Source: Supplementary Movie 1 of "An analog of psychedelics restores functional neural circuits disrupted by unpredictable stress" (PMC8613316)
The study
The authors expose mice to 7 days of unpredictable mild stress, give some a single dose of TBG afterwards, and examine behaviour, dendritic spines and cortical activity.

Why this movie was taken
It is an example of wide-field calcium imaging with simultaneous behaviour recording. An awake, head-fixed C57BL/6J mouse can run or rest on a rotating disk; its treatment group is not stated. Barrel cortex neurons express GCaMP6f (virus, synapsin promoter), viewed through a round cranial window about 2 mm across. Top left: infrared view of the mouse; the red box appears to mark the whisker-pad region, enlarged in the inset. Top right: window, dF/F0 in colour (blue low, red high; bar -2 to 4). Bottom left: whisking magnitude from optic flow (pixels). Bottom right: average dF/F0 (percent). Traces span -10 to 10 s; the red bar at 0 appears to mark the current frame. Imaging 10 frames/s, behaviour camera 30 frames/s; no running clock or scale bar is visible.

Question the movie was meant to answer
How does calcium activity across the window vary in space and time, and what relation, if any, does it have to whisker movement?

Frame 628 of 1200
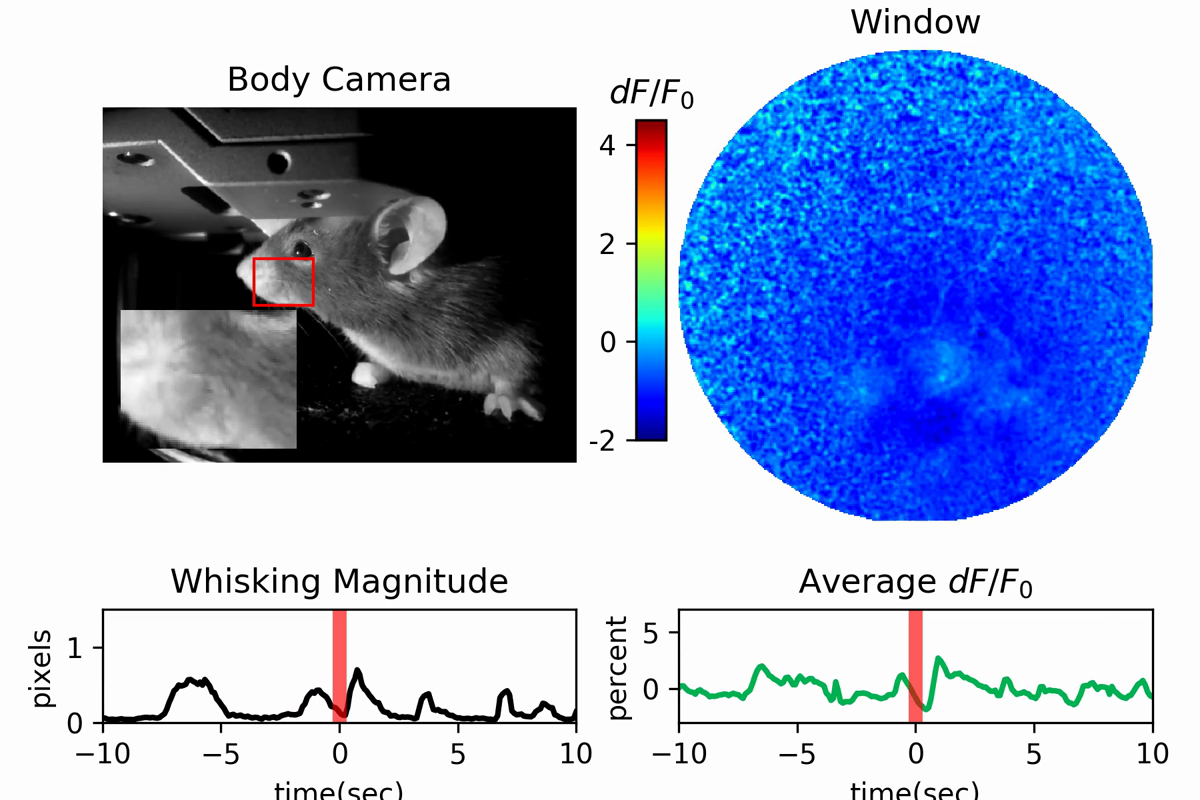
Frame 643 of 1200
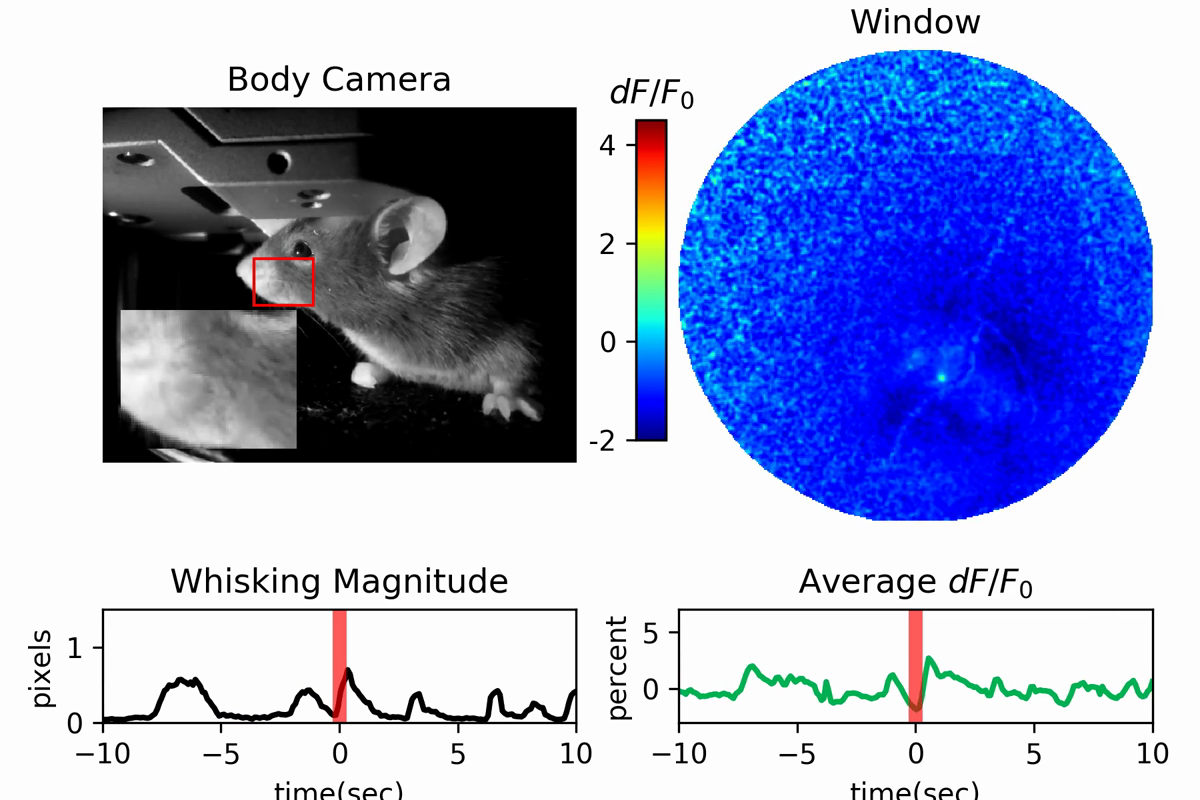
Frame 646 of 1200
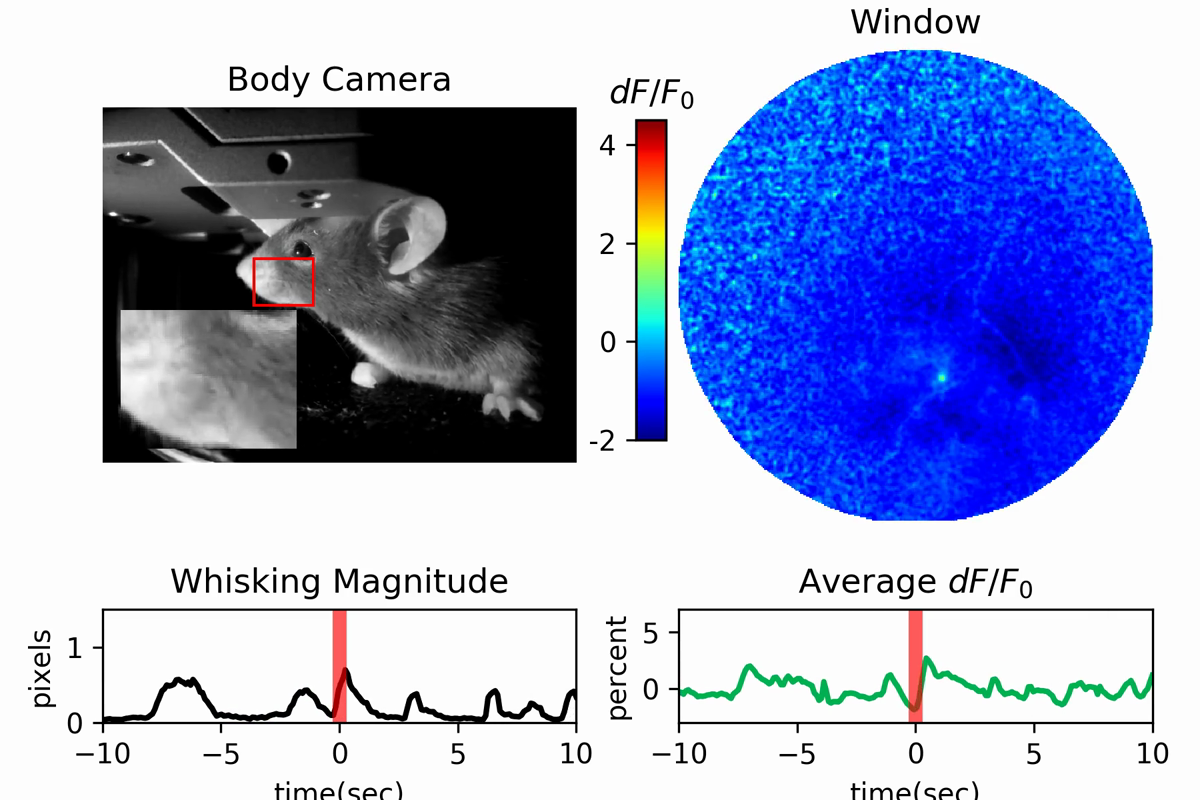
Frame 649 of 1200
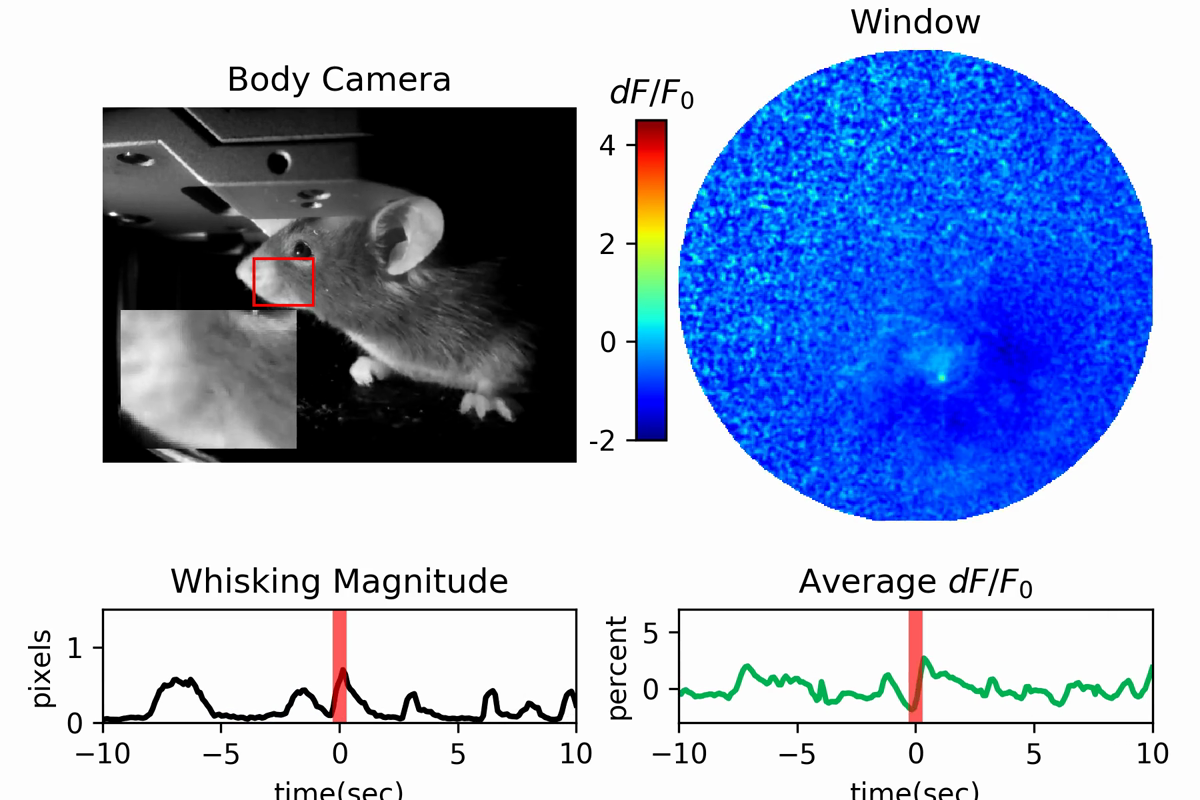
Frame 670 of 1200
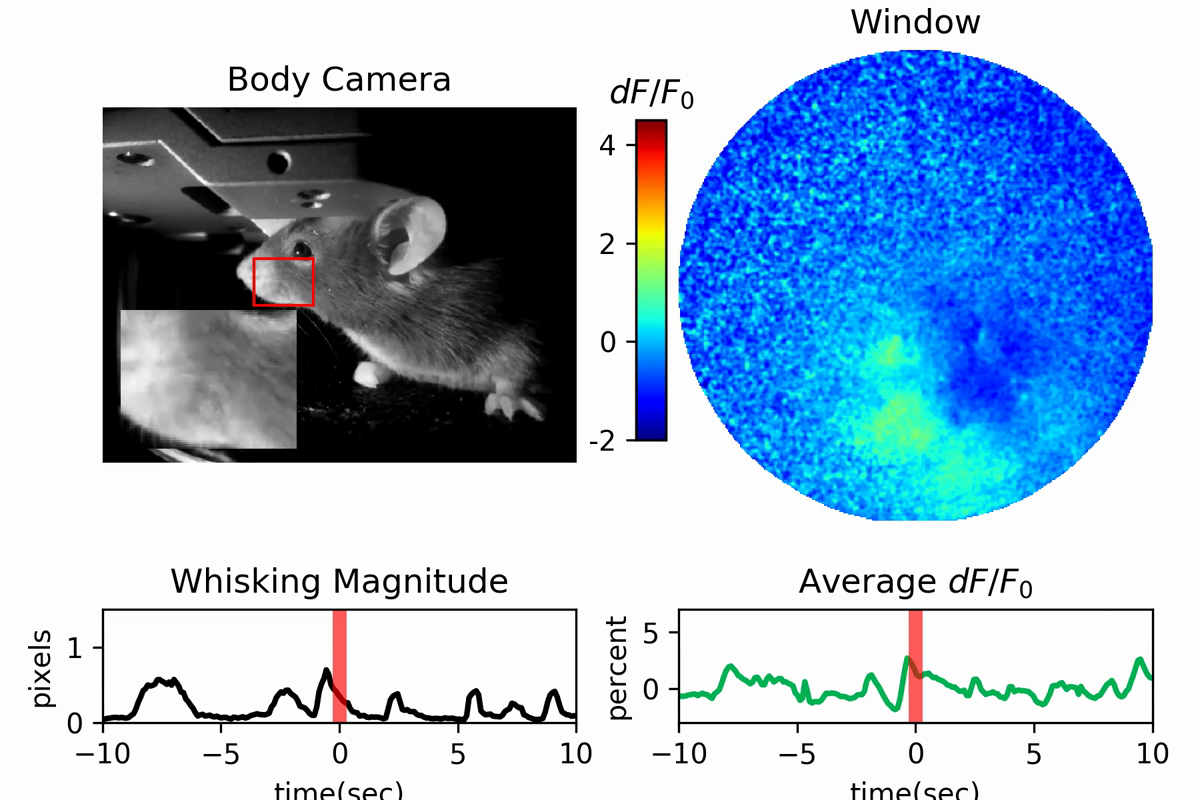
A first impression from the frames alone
The site that stays active in the shared low state, and is first to lead, becomes the quiet core of the later ring. In the trough (628-646) almost the only signal left is a compact central patch with a tiny spot. At 649 this patch is the first clear focus as movement starts. By 670-685 about the same place is the low core while tissue around it is active. A low area near here also appears at 69, 137, 172, 616 and 753 beside active neighbours. These neurons may work in antiphase with the surround: they ignite it and are then suppressed by inhibition, or they belong to a column that is driven differently. There are non-neuronal alternatives. Weakly responding tissue would look bright in troughs and dark in peaks, and vessels here invert in the same way. However, the spot reaching nearly 1 while its surroundings fall is more than a constant level.

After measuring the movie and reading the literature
Bright central spot is not the ring's core
In one 40-second movie a cell-sized bright point does glow while the surrounding mouse touch cortex is dim, but its neighbourhood then lights up with the rest rather than leading or opposing it, and the dark centre seen just afterwards lies to one side and reaches the spot only later.

What cannot be tested comes first: there is no raw data, haemodynamic reference, barrel map, cell labelling or second movie, so cause and cell type remain unknown. All counts are from one mouse and 40 s.

The first reader saw one site that stays active in a shared low state, leads the recovery, and then becomes the quiet core of a ring. I decoded the colours to dF/F0 and followed fixed regions.

The first part is real, in one event. While whole-field calcium falls (635-646), a central patch stands above its surroundings. In it a cell-sized point rises in absolute terms, -0.24 to +0.72 between 635 and 639, while neighbouring regions fall. It does not move and has no dark partner.

The rest does not hold. The patch reaches half its rise after the southern and western regions; only the point is early. Over nine upswings the patch leads its surround in two, ties in five and lags in two. It climbs to +1.09 with the peak. The low core at 653-681 lies 0.25-0.3 mm east, overlapping the patch no more than chance; only at 683-699 does the low area cover about 70% of it. Patch and surround correlate positively at zero lag (r=0.46).

The best reading is ordinary. The point is probably a superficial labelled cell with sparse transients: two episodes in 40 s, one without a whole-field upswing. Six similar points flash elsewhere, and it is not unusually tied to troughs. A clear new rise accompanies one of nine whisking onsets. PV and VIP cells do fire more at onset, but identity is untested. The patch looks bright in the trough largely because it follows the field with low gain. Activity is patchy and moves, among vessels that run opposite to the field (r=-0.70).

Some results speak against this. Low gain does not explain how far the core and eastern sites fall (z about -1.6). The patch is less coupled to its surround than most sites (8th percentile). In five of seven cases a relatively high patch turned relatively low at the peak. Residual haemodynamics or filtering may shape the core: non-expressing tissue drifts too (see).

The source paper analyses whole-field and pixel-wise whisking correlation. Its Fig. 3a shows patchy foci around a low centre beside a vessel, undiscussed in the passages read; Fig. 4 shows sparse cells. Supplementary Fig. 5 could only be read as a legend. What remains new is one coincidence; interest is low.

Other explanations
A. Patch ignites the surround and is then inhibited (about 3%). For: the point rises first in this event; the low area covers the patch at 683-699. Against: patch leads in 2 of 9 upswings, joins the peak, correlates positively at lag 0. Inhibition is untested.
B. The point is an interneuron driven at whisking onset (about 7%). For: its jump at 635-639 coincides with the whisking rise (0.12 to 0.23); PV and VIP cells raise firing at onset. Against: of 9 whisking onsets only this one shows a clear new rise; at 7.9 s the point was already active. Local point signal vs whisking r=0.24, P=0.09. The authors judge most labelled neurons excitatory.
C. Haemodynamic or ICA-filter residue as main cause of the low core (about 30% for the core; about 10% for the point). For: vessel inversion r=-0.70; the core lies where the authors' removed vessel component branches and where their mask has a notch, if Fig. 3a shows the same window, as it seems to; non-expressing tissue drifts -0.15 to -0.64 in the event and correlates with whisking at -0.31; the filter subtracts and re-adds a global mean; GFP alone gives about 1% at locomotion onset. Against: the point's rise of about 1 unit in about 0.1 s is local and not vessel-shaped.
D. Brain motion over a bright object (about 5%). Against: no negative lobe and stable centroid in this event. Raw frames cannot be checked.

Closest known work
Nearest opened: PMC8613316 (source; text passages, Figs 3-5). Same: same preparation, patchy foci around a low centre in Fig. 3a, sparse asynchronous cells in Fig. 4. Differs: no centre-surround or timing analysis. What is left as new: only one timing coincidence of one point with one upswing. 
PMC10174627 (passages opened): ICA filtering of widefield calcium data, activations hundreds of micrometres across, vascular components, global mean re-added; hemispheric scale, no core/ring. 
PMC10263341 (passages opened): at whisking onset PV and VIP firing rises, excitatory firing barely changes, superficial SST cells hyperpolarise; single-cell voltage, no spatial sequence. 
PMC12119086 (passages opened): haemodynamic occlusion gives about 1% apparent GFP change at locomotion onset; visual and cingulate cortex. 
PMC8632658 (passages opened): a few barrel cortex cells lower calcium on whisker stimulation; evoked. 
PMC6565743 (abstract only): layer 2/3 modulation by running and whisking. PMC8490437 (abstract only): heterogeneous waves in S1.

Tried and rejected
Antiphase: rejected, r positive at lag 0, inside and outside the event. Patch as leader: leads in 2 of 9 upswings. Same-site core: rejected for 653-681, accepted for 683-699. Point time-locked to whisking: r=0.24, P=0.09; clear new rise at 1 of 9 onsets. Point specially active in troughs: no, 67% of active frames below mean against 59% base. Low gain as the whole account of the core: rejected, residual z -1.62. Motion dipole: none in this event. Clipping: none. Positive controls: the shift test finds surround vs whisking r=0.44; the point-vs-field measure finds 2 points that follow the field (r 0.41, 0.59). Checks failed technically and were redone (7, 11).

